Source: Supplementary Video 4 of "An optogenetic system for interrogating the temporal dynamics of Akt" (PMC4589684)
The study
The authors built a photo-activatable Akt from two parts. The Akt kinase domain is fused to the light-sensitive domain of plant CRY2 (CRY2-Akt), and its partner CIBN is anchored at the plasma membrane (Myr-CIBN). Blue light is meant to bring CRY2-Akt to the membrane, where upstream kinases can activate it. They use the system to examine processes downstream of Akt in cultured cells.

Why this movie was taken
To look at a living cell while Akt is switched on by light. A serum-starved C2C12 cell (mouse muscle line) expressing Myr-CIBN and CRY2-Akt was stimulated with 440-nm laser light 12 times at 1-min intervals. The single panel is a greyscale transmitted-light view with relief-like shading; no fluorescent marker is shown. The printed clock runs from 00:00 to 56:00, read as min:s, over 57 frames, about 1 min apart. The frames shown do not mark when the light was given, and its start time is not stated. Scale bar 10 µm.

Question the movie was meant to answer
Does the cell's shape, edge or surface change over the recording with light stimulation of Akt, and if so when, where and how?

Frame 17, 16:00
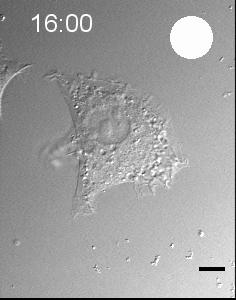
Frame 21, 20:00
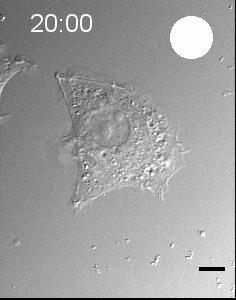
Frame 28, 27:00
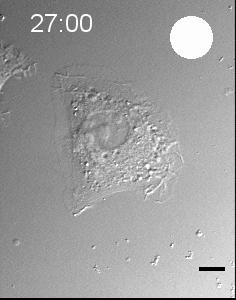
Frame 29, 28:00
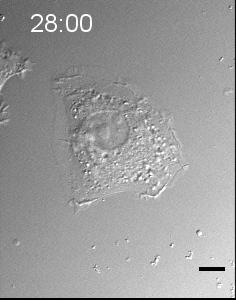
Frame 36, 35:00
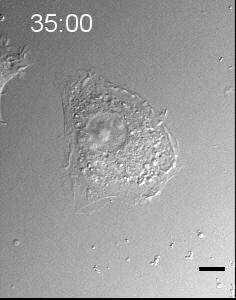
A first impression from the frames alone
A tensed, fixed border converts into a broad lamella only during the light train, then lifts as one long ridge. Seen: this border holds its position for the first 16 min while other borders ruffle. A small veil appears at about 21:00, a flat organelle-free sheet runs along nearly the whole side by 25:00-27:00, and a long straight ridge follows at 29:00-30:00. Of all the edge changes, this one departs most clearly from the pre-light baseline. Established: Akt/PI3K signalling can promote Rac-dependent protrusion. Inference: the 5-11 min lag suggests that a contractile actin cable along the concave edge had to relax or disassemble first, rather than simple switching-on of actin assembly. One cell cannot exclude coincidence or a direct light effect.

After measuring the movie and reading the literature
Cell's taut edge fades, then spreads during light
In one muscle cell with light-switchable Akt, a smooth inward-curved side sprouts a lasting thin sheet about 5 minutes after the light starts, but its sharp outline had already been fading steadily for 15 minutes before any light, so the light is not shown to be the cause.

Everything here rests on one border of one cell, with no matched control for ruffling. The tests that would settle cause, namely CRY2-only, kinase-dead or unlit cells and actin or myosin labels, cannot be run on the paper's files.

The film shows a serum-starved C2C12 cell with a long, smooth, inward-curved left side. The on-screen disc dates the light to 16-27 min. The first reader saw this side stay fixed, open into a sheet only during the light, then lift as a ridge, and inferred that a contractile cable had to let go first.

The opening is real. Texture just outside the lower half of that side exceeded its pre-light threshold in 1 of 16 frames before light, 0 of the first 5 lit frames, and 35 of 36 frames from frame 22 on. The best single step is frame 22. By eye, a veil comes at 21-22 min, a sheet by 25-28 min and a ridge at 29-31 min. Drift and focus cannot explain it.

Much speaks against the rest. The ridge follows the last pulse, more ridges come later, and strip texture is highest in the last 17 frames. The dark line marking the lower edge loses half its depth before light and fades at the same slope before and during it, 1.48 and 1.47 grey levels per minute. The cell's lower concave border was already advancing, without speeding up. Activity on the top and right borders falls over the film. The one neighbour filled a concave notch before any light, which is close to the first reader's own refuting case.

The 5-11 min lag therefore cannot time a light-triggered cable disassembly, and relief contrast shows steepness, not actin or tension. Akt/PI3K-driven sheets added to ongoing flattening remain the leading explanation (about 45%), with spontaneous spreading close behind (33%) and a direct light effect possible (14%). The paper's blots show Akt activity mostly gone by about 40-48 min on this clock, if the two set-ups compare (Fig. 3a), whereas the border stays active.

The paper already reports light-induced ruffling and arrows this side's ridge in Supplementary Fig. 5a. Its before/after pair hides the pre-light trend. Photoactivated Rac1 gives extension then ruffling, and light-driven PI3K wakes quiet neurites; blue light alone can alter motility. What is left as new is a caution about the baseline and a weak idea: edge state before stimulation may set when each border responds.

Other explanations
1. Spontaneous spreading, light coincidental, about 0.33. For: unbroken edge fade (r2 0.94), unchanged advance of the lower border, and pre-light filling of a concave notch in 1 of 1 neighbour. Against: the lower-left strip is quiet in 15 of 16 pre-light frames and active in 35 of 36 from frame 22.
2. Direct 440-nm effect independent of Akt, about 0.14. For: no CRY2-only ruffling control; moderate blue light raised PC3 motility (PMC8718804). Against: in the paper's focal-light assay the CRY2-only cells (N=31) carry no significance mark, but that assay differs.
3. Light had to dismantle a contractile cable first (first reader), about 0.06. For: the line fades before the sheet is full. Against: fading began at frame 1 with the same slope before and during light; DIC shows steepness, not actin or tension. No test of tension possible here.
4. Focus, drift or compression, about 0.02. Against: stable debris contrast, sub-pixel drift, constant empty patch.

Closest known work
Nearest: PMC4589684 (source, opened): the same cell and border, ruffling after light; what is left as new is only the time course and the pre-light trend.
PMC4029798 (opened): local photoactivated Rac1 in PC-3 cells gives flat extension, then ruffling, with PI3K needed for extension; same sequence, different actuator and cell.
PMC3737352 (opened): light-driven PI3K gives filopodia and lamellipodia in quiescent neurites; same idea of waking a quiet edge, via PIP3 in neurons.
PMC3396643 (opened): blebbistatin washout gives lamellipodia, then actin arcs along concave edges after about 3-5 min; arcs form rather than vanish, and no Akt.
PMC8718804 (opened): blue light alone alters PC3 motility; supports rival 2.
No paper found showing Akt opening a concave border.

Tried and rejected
Automatic outermost-edge detection on the left side was erratic. Bottom-border detection failed at columns 95 and 125; slopes use column 115, and column 105 gave 0.74 +- 0.06 before and 0.51 +- 0.13 during light. The upper-left edge-depth measure changed little before light (0.28 +- 0.16 per min), so the pre-light fading is shown for the lower half only. A rise in one background patch after frame 43 was local; another stayed at 3.9-4.1. Neighbour as control: expression unknown, and its concave side also showed ribbed protrusions at frames 24-28.

